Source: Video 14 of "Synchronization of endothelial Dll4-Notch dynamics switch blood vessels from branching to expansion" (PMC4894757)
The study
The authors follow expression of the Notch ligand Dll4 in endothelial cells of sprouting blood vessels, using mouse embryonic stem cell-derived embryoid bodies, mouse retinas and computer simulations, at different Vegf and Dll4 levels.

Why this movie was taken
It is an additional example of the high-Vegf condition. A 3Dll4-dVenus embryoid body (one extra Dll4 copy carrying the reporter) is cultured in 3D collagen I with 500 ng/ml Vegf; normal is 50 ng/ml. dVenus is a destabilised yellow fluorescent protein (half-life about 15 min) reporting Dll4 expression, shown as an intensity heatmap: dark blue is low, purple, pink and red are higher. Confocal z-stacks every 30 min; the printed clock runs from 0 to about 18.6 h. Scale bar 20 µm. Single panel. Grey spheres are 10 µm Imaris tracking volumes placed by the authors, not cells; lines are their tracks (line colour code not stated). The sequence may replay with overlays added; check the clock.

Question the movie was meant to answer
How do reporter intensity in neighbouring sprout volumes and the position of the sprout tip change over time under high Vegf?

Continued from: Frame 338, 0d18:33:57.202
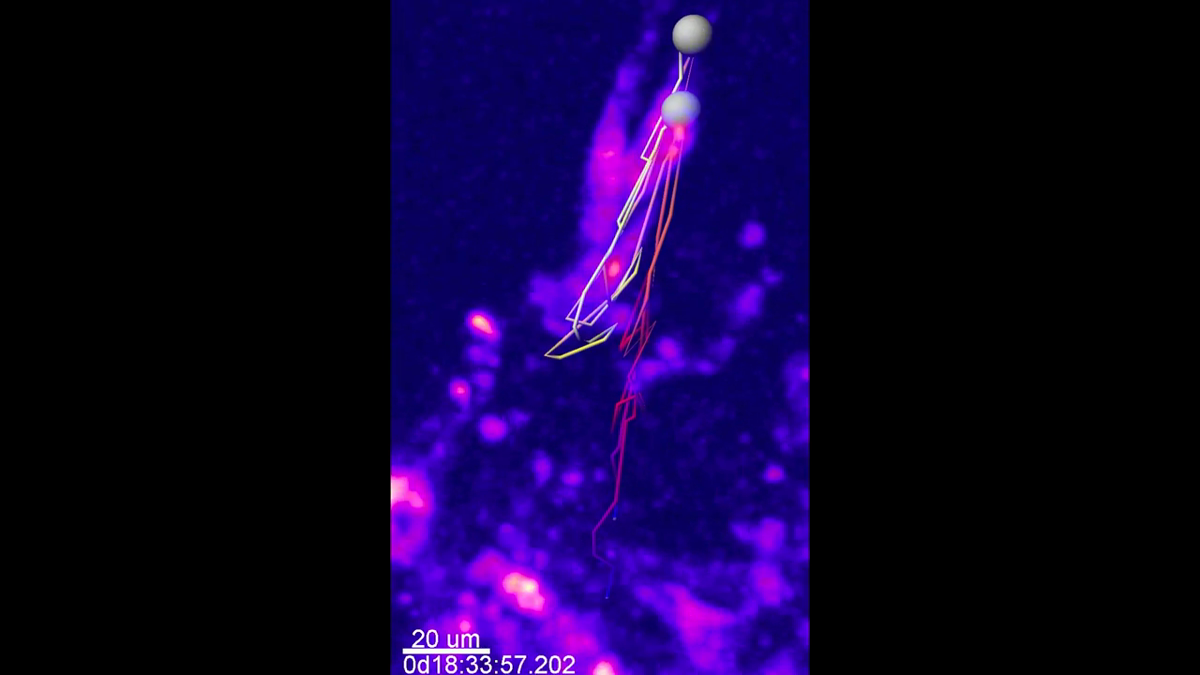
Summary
Vegf drives endothelial cells into the collagen and raises Dll4. Dll4 activates Notch in touching neighbours, normally lowering their Vegf response and Dll4. With excess Vegf, this sprout migrated in bursts rather than extending steadily. From a slender process at 0 h, its front surged between 2 and 4 h, recoiled about 15 to 18 µm by 4.5 h, and was joined by a column from the base. It then reached the edge of the view by 10 h, about 110 µm ahead of its start. Its tracked tip lost roughly 55 µm by 12 h, while the body retreated about 20 µm and a second process joined the front. Bodies then spread, regrouped at 13.5 to 14 h and gained little ground until 16 h. Followers closed in by 17 h as the front advanced again, and by 18.5 h two spindles led side by side. These cycles probably reflect protrusion, failing adhesion and actomyosin contraction. dVenus rose and fell between stacks, consistent with changing Dll4 expression, though cell shape and overlap also altered its brightness. Later passes replayed the same period with six, then two, then one tracking volume at the tip.

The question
Partly. Tip position is clear: the single tip volume advances to 10 h, retreats to 13 h, makes little net gain to 16 h and returns to its furthest reach by 18.5 h. It does not always mark the finest protrusion, which sometimes holds while the volume drops back. Two normal-Vegf examples from the study behave more steadily: one gains about 200 µm in 14 h with almost no retreat, the other slips back by up to about 18 µm. Another high-Vegf example repeatedly falls back, by up to about 30 µm. dVenus fluctuates, and neighbouring parts are similar at 5.5, 9.5, 11 and 13.5 h but differ at 6, 7 and 16 h, so synchrony is incomplete. From the displayed intensities, the paired volumes tend weakly to rise and fall together (rank correlation about 0.4), as in the other high-Vegf example (0.6), whereas the two normal-Vegf pairs tend to oppose (about -0.2 to -0.3). The spacing differs between movies, and this pair, 10 to 22 µm apart, may lie within one cell and often misses the stronger follower. This agrees with synchronised Dll4 under high Vegf but, without cell borders or Notch readout, shows neither its strength nor its cause.

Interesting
1. After its longest reach the sprout front collapses between 10.5 and 12.5 h. A long process is lost much faster than the cell body retreats. It may lose adhesion under contractile load, or simply become too thin to show dVenus. I am confident of the body's retreat, less of the cause. Imaging a membrane marker, actin and paxillin every few minutes, with and without a myosin inhibitor, would test this.

2. At 17.5 h about 50 µm of gel behind the sprout holds only specks, and a gap remains at 18.5 h. The group may have detached, or Dll4-low cells may bridge it. I am unsure which; a constitutive membrane label and VE-cadherin staining would tell.

3. High Dll4 does not reliably mark the advancing cell: a bright basal body shifts less than 20 µm by 10 h while the front gains over 100 µm, and followers outshine the front at 7 and 16 h. Around 6 h the leading protrusion appears above a column that had risen from behind, a possible change of leader. Leadership may depend more on adhesion or contact than on momentary Dll4. My confidence is moderate. Nuclear tracking with Dll4 and Notch reporters in mosaic embryoid bodies could test whether Dll4 changes precede advance or position swaps.

